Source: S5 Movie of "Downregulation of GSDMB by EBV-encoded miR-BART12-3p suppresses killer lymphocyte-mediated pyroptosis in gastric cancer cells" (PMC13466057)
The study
The authors co-culture human gastric cancer cells, with or without Epstein-Barr virus (EBV), with killer lymphocytes, and test how the virus and the pore-forming protein GSDMB affect what happens to the cancer cells.

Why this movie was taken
It is the control for a GSDMB isoform 3 overexpression experiment. AGS-EBV cells (the AGS gastric adenocarcinoma line infected with recombinant EBV strain M81) were transfected with empty vector, stained beforehand with calcein AM (green, a dye held in cells with intact membranes), and co-cultured with NK-92MI natural killer cells, which are not stained, at 4 NK cells per cancer cell. Single panel, green fluorescence over a transmitted-light image. Printed labels mark "AGS-EBV-NC" (green cells; NC presumably negative control) and "NK" (unstained cells). The methods give one image every 5 min; the printed clock runs from about 0 to 12 h. Scale bar 50 µm.

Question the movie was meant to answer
What happens to the green cancer cells in the presence of NK cells over the recording, in shape, size, surface and green signal, and when?

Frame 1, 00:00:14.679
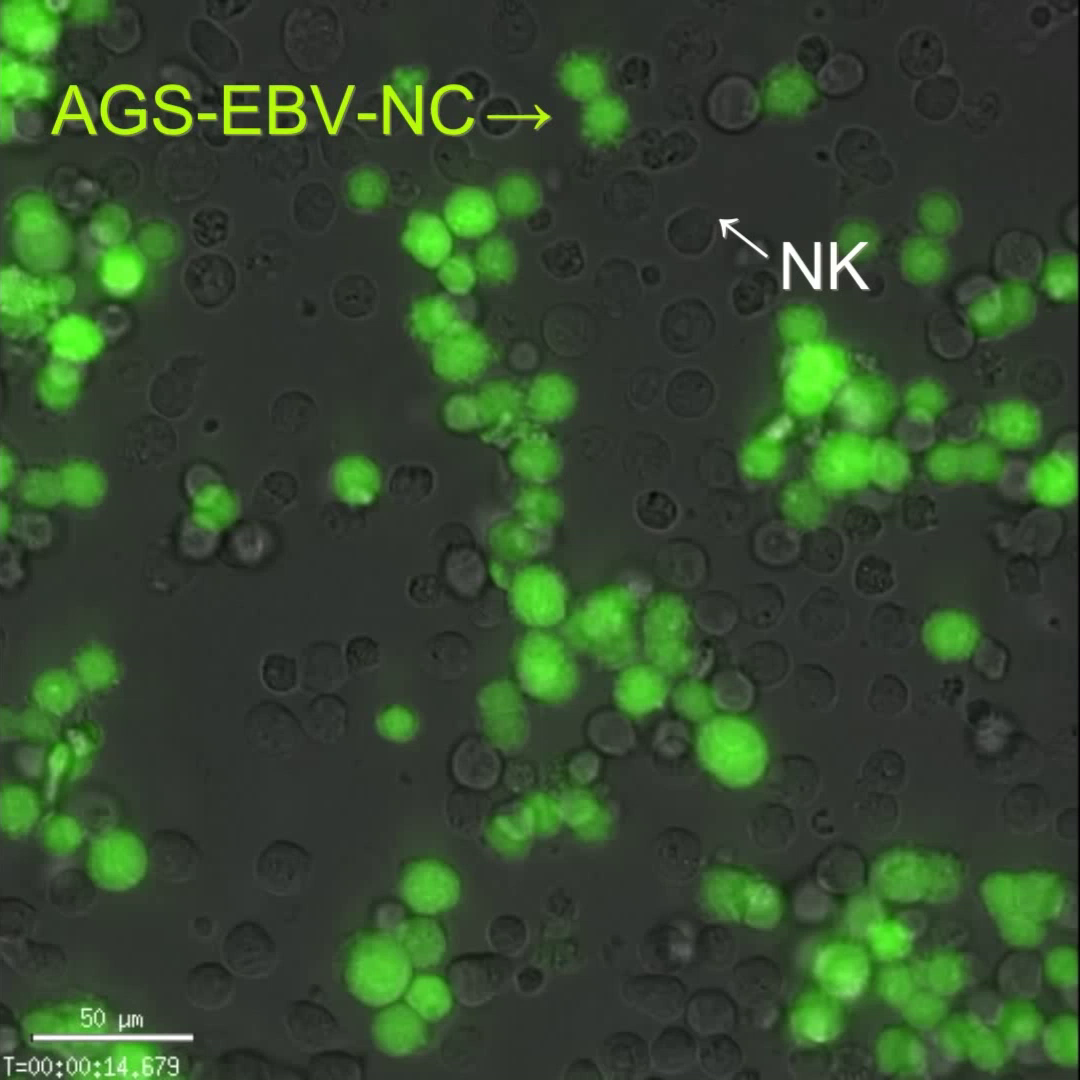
Two human cell populations meet here. AGS-EBV gastric cancer cells, carrying an empty vector, have converted calcein AM with their own esterases into a dye that stays inside while the plasma membrane is intact. Unstained NK-92MI killer cells surround them. In other work, NK cells dock on a target and release perforin and granzymes: granzyme B drives caspase-dependent apoptosis, with shrinkage and blebbing, while granzyme A can cleave GSDMB, freeing a fragment that, in pore-competent isoforms, opens the membrane and causes swelling and lysis. This control, without added GSDMB isoform 3, asks what NK attack does with only whatever GSDMB the cancer cells make themselves. Calcein reports membrane integrity, while cell shape helps suggest the route of death.

At the start, most labelled cancer cells hold calcein throughout a rounded body, roughly 12–22 µm across, so their membranes are largely intact. They sit in chains and clumps and have not spread as attached AGS cells normally do, probably because they were recently detached. Differences in brightness probably reflect cell thickness and dye loading. NK cells lie mostly between the clumps, some already touching targets, though contact alone does not show killing. A few cancer cells are already rough-edged or granular, so some damage may predate the recording.

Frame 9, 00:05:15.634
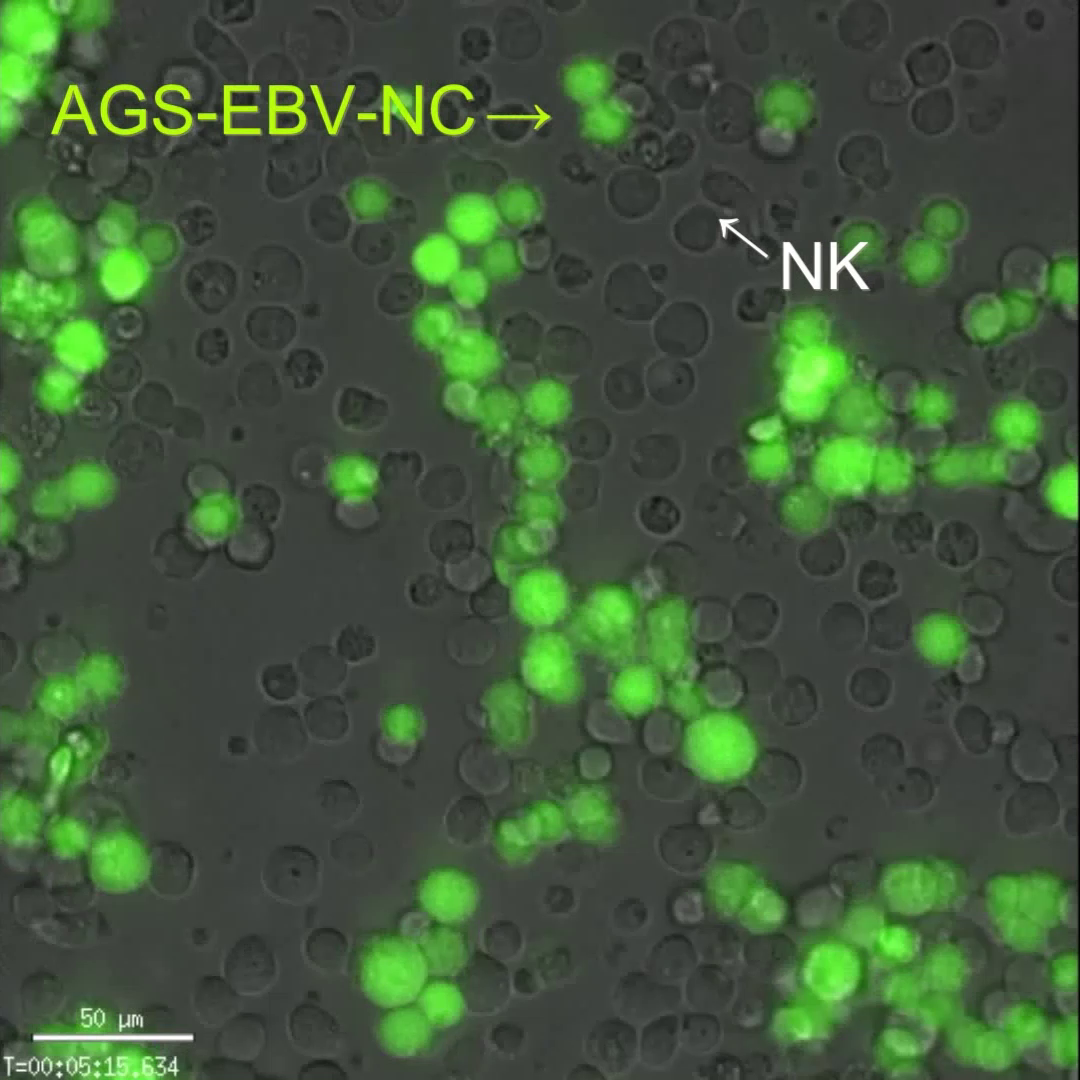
The NK cells are searching and docking, and the cancer cells have not yet lost calcein. In five minutes many killers have changed neighbours while the tumour chains stay almost in place, which fits active crawling by NK cells, perhaps helped by settling and drift. New contacts have formed: an NK cell now sits directly against the small isolated cancer cell left of the central chain, another presses on the lone cancer cell further up, and one has reached the labelled pair. These could be early synapses, where adhesion and activating receptors would precede granule release, but contact is all the movie shows.

The contacted targets keep rounded bodies and their dye, with no clear swelling or collapse. Several cancer cell outlines look smoother, though a focus shift could explain this. The cell at the left edge that was already granular now shows distinct calcein-bearing globules. It was probably dying before recording began, so it says little about NK killing.

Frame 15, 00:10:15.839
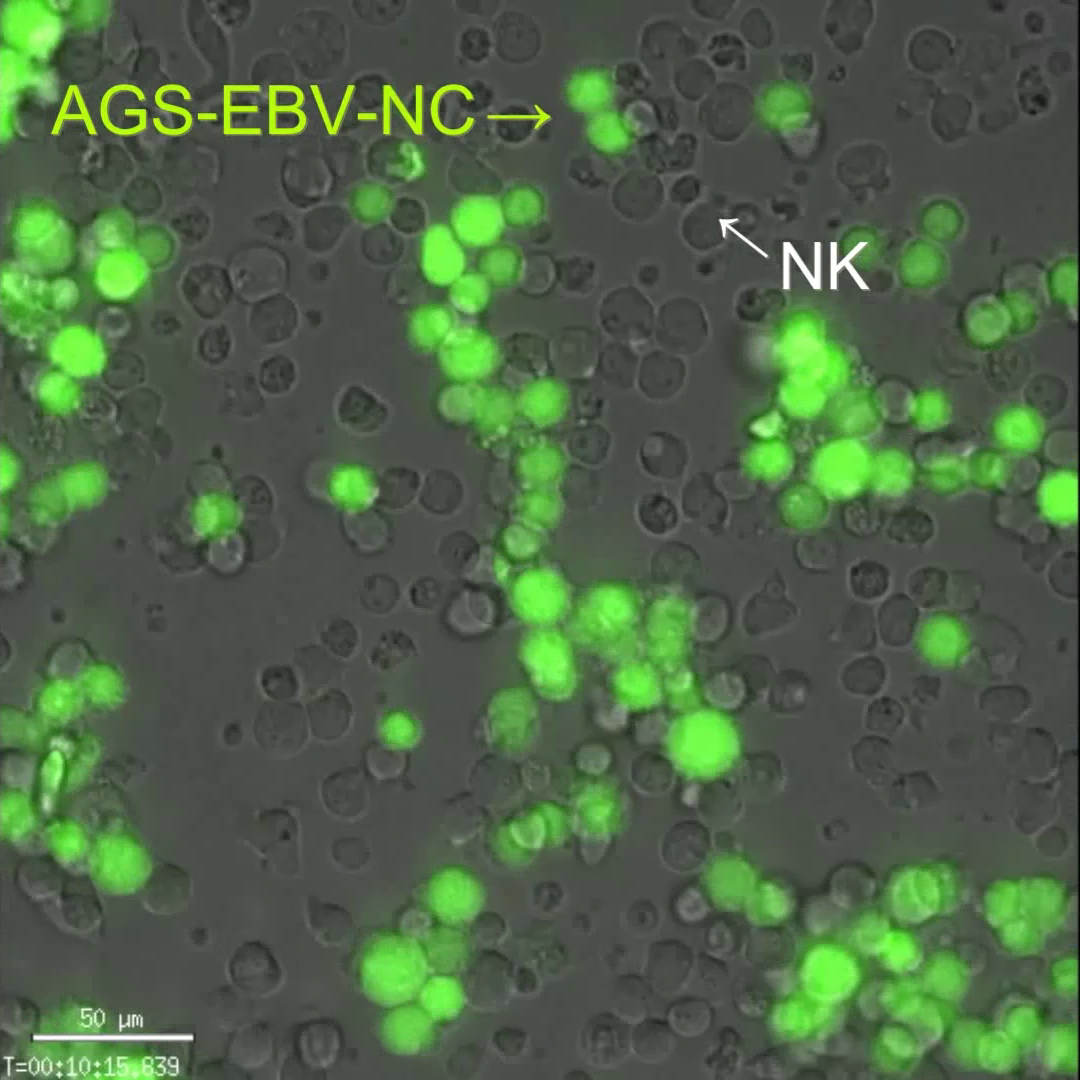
The NK cells are still scanning and making contacts, and most cancer cells are resisting or have not yet been hit. Several killers between the clumps have gone from round to pointed or irregular, as crawling lymphocytes do when they polarise, and many have changed neighbours. Some contacts persist: the lone cancer cell left of the central chain and the one below it each still have an NK cell against them, yet both remain compact and full of calcein. Their membranes are therefore not grossly leaky after at least five minutes of contact, though granzymes could already be inside without a visible effect.

The dying cell at the left edge has broken up further into distinct globules. Their retained calcein suggests sealed, apoptotic-type fragments rather than a burst cell. A ragged labelled body has also appeared beside NK cells above the central chain; it is probably a drifting or NK-carried fragment, since no intact labelled cell occupied that spot before.

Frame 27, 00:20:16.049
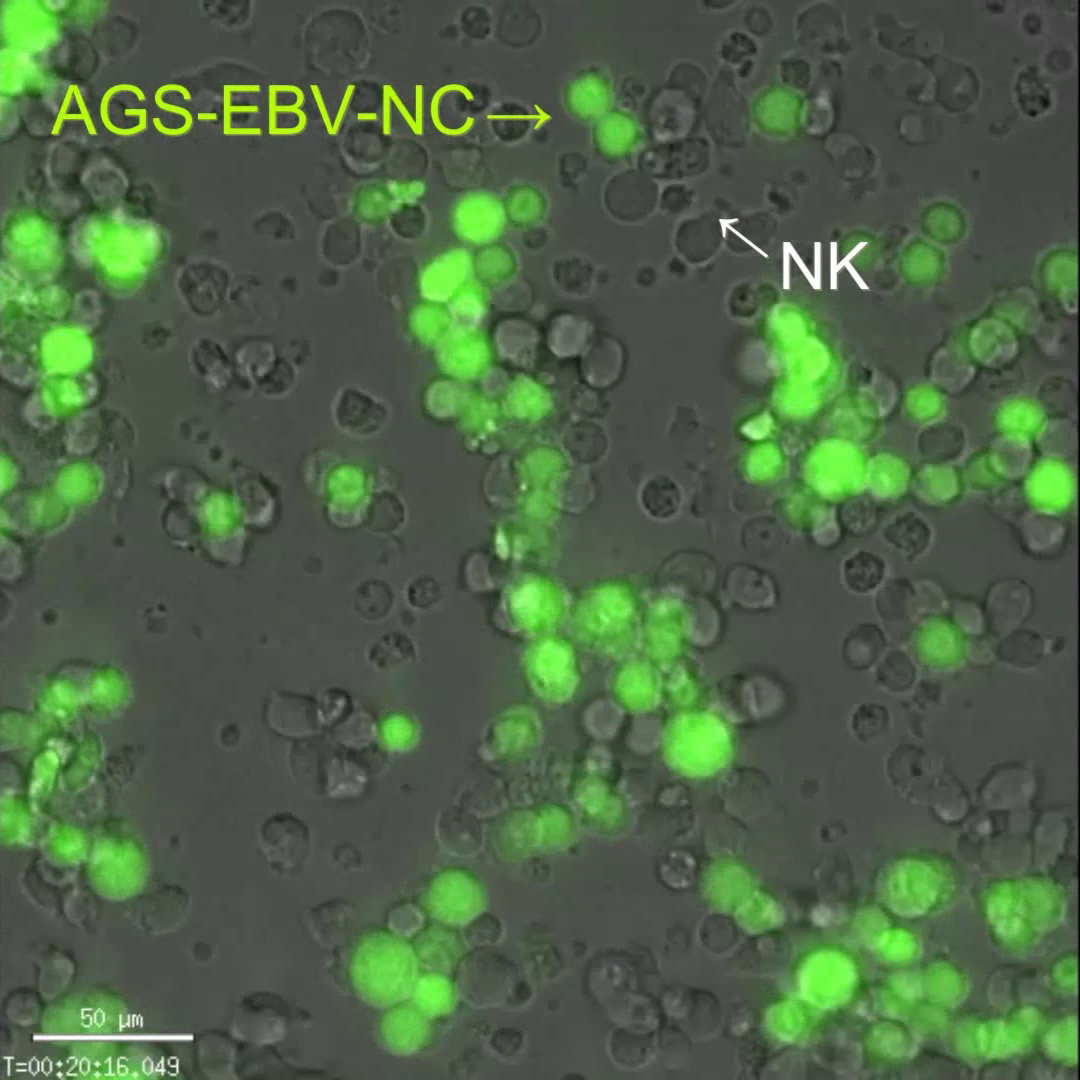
The NK cells have moved from scanning to gathering on targets, and a few cancer cells are now changing shape without losing their calcein. Several killers have pressed around the two lone cancer cells left of the central chain, and others have collected into unlabelled clumps, probably through NK-to-NK adhesion. Contacts are exchanged as this happens: the small lone cancer cell further down has lost the NK cell that sat beneath it, but the edge of a growing NK clump now abuts its other side. It remains round, about 12 µm across, and bright.

In the upper-left group, the brightest cell and its neighbours became a lobed, rough-edged mass between 15 and 20 minutes. A smaller cell below them turned irregular by 15 minutes. Retained dye with an uneven surface fits early apoptotic blebbing after granzyme delivery, but NK pushing or cell overlap could also explain it. No clear ballooning followed by sudden dye loss is visible.

The ragged fragment above the chain has shifted against a dim labelled cell, supporting the earlier idea that it is mobile debris.

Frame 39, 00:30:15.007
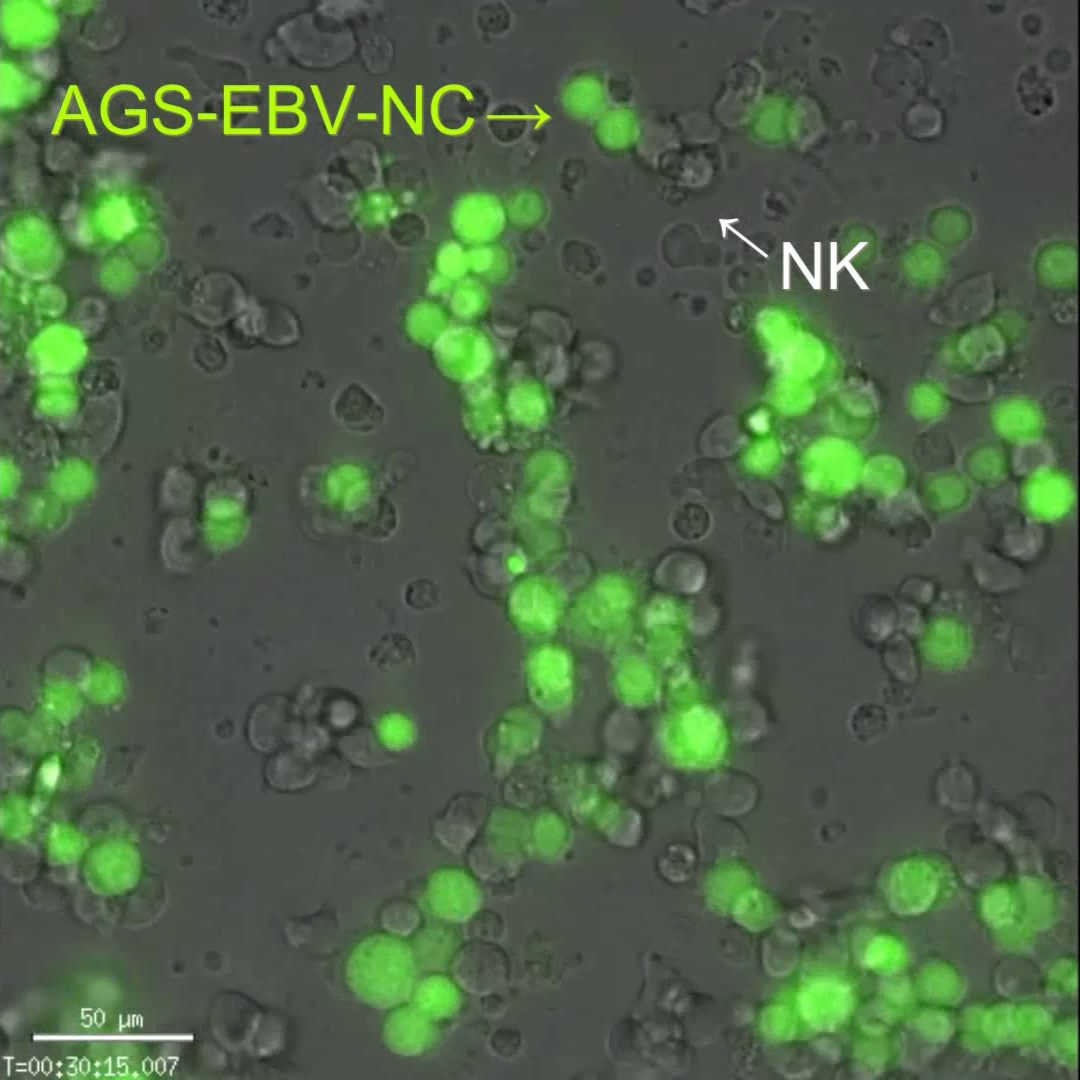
NK attack, or damage it has accelerated, is now probably beginning to break up a few cancer cells, while most still resist. The brightest cell of the upper central chain loses its smooth outline and is a group of small lobes by 25–30 minutes, still fully labelled. At the lower end of that chain one cell turns granular by 30 minutes; the row of small beads along its lower edge was already there when recording began, so its injury probably predates much of the NK contact. Its pale neighbour slides over it and is overlapped rather than lost. Another cell, below the middle of the chain, has turned speckled. Dye held in separate bodies fits apoptotic blebbing and fragmentation; no labelled cell clearly balloons.

NK cells keep pressing on the lone cancer cell furthest left of the chain, whose dye now looks divided by a band, from either constriction or an overlying killer. Its lone neighbour is lobed but still labelled. The upper-left mass has resolved into a compact bright cell and two dimmer round cells, so its earlier lobed outline was probably at least partly overlap rather than blebbing. The large cells in the lower central cluster remain smooth and intact.

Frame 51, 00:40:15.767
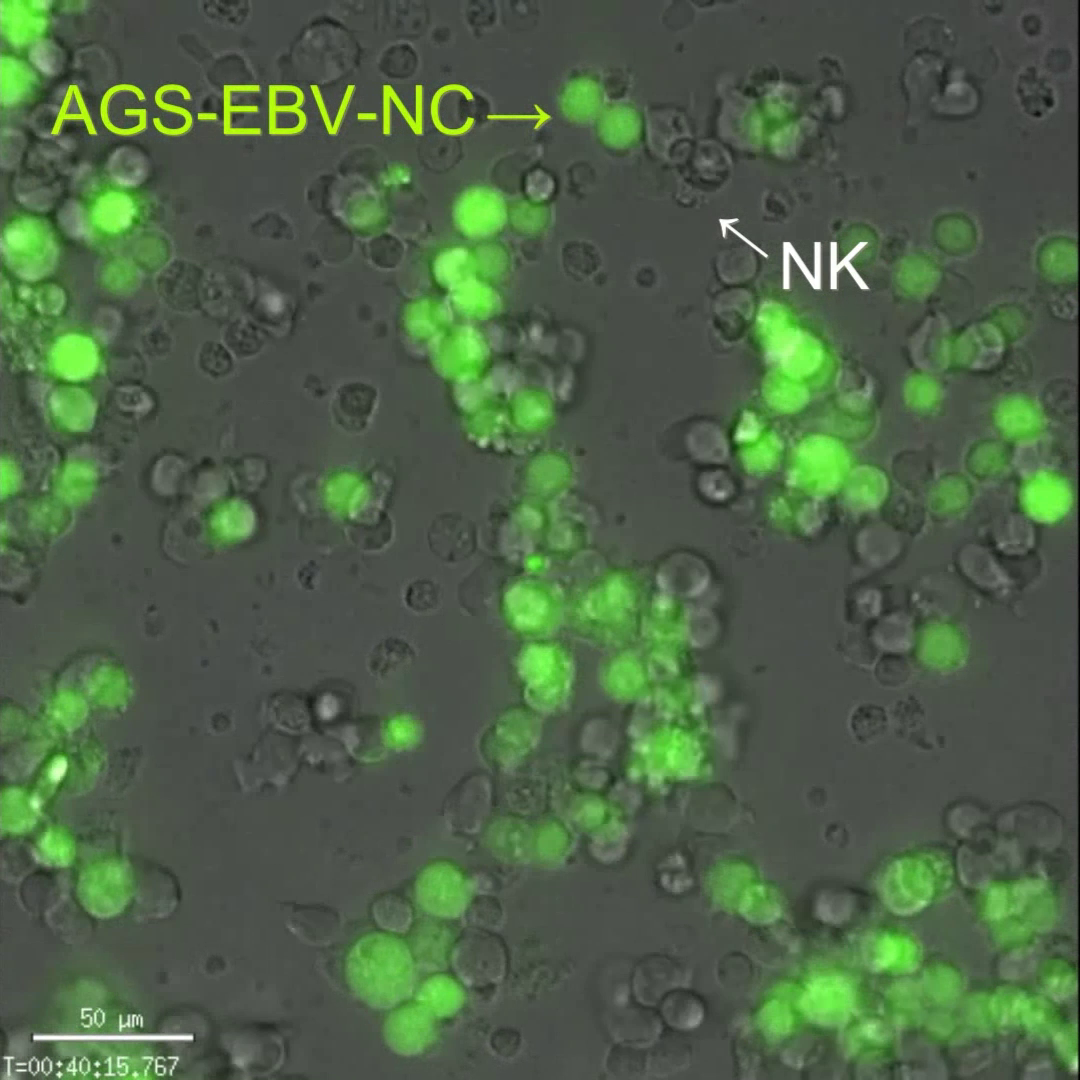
NK attack has probably now driven a large cancer cell into apoptosis. At the lower right of the central network, the big bright cell that was smooth at 30 minutes has a knobbly surface by 35 minutes, and by 40 minutes it is a cluster of calcein-bearing blebs, with NK cells against its flank. Such fast blebbing fits caspase-activated actomyosin contraction, probably after granzyme B delivery, which the movie does not show. Much of the dye stays inside the blebs, arguing against a single large membrane rupture; no ballooning precedes the change.

Near the top, the lone cancer cell ringed by NK cells goes from round to several labelled lobes. The dim cells in the middle of the chain also separate into smaller bodies, though NK cells overlying them could contribute.

The lone cell furthest left is again one compact, bright body, so its earlier band was more likely an overlying killer than constriction. The large lower cluster remains smooth, so killing is not synchronous.

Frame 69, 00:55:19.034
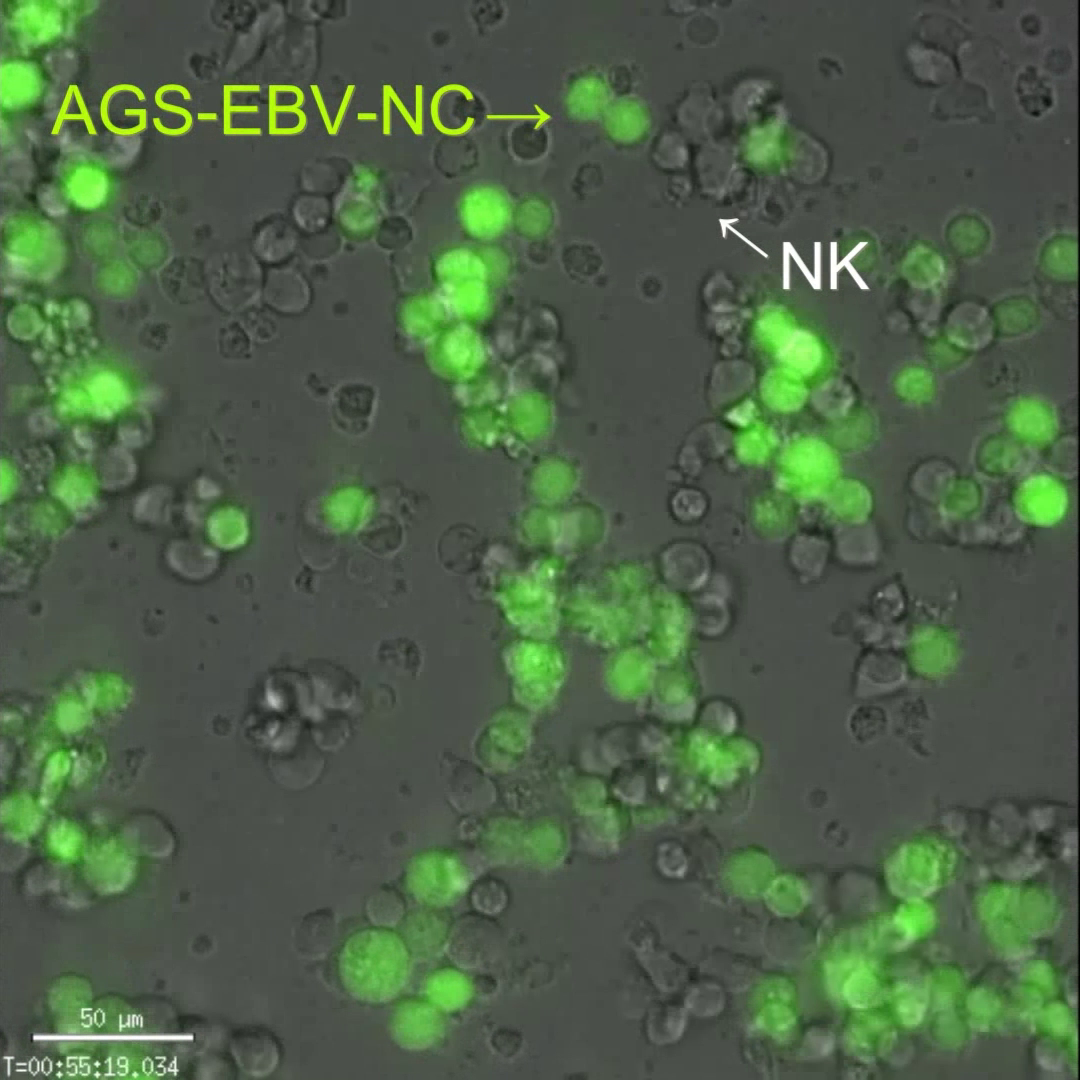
At least one cancer cell has now lost its calcein abruptly, giving the first clear sign in this control that attack can end in membrane failure. The small lone cell beside the NK clump, left of the lower chain, was round and bright at 40 minutes. At 45 its outline is uneven and spread from about 11 to 14 µm, with almost all its dye still present; by 50 about nine-tenths of the dye is gone. A pale round remnant, about 9 µm across, stays at the same place, so the target was not simply lifted away or hidden by the tightening clump. Perforin damage or GSDMB pores fit so sudden a loss best, though rapid rupture after blebbing is possible. The brief spreading could be blebs or swelling; five-minute sampling cannot tell.

In the left-hand group, a labelled cell similarly fades by 50 minutes, and its bright neighbour goes from round to ragged by 55.

Blebbing, meanwhile, spreads through the central network: two formerly smoother cells at its left side are knobbly by 55 minutes yet still labelled, which favours apoptosis. The lone cell furthest left and the large lower cluster still hold their dye despite nearby NK cells.

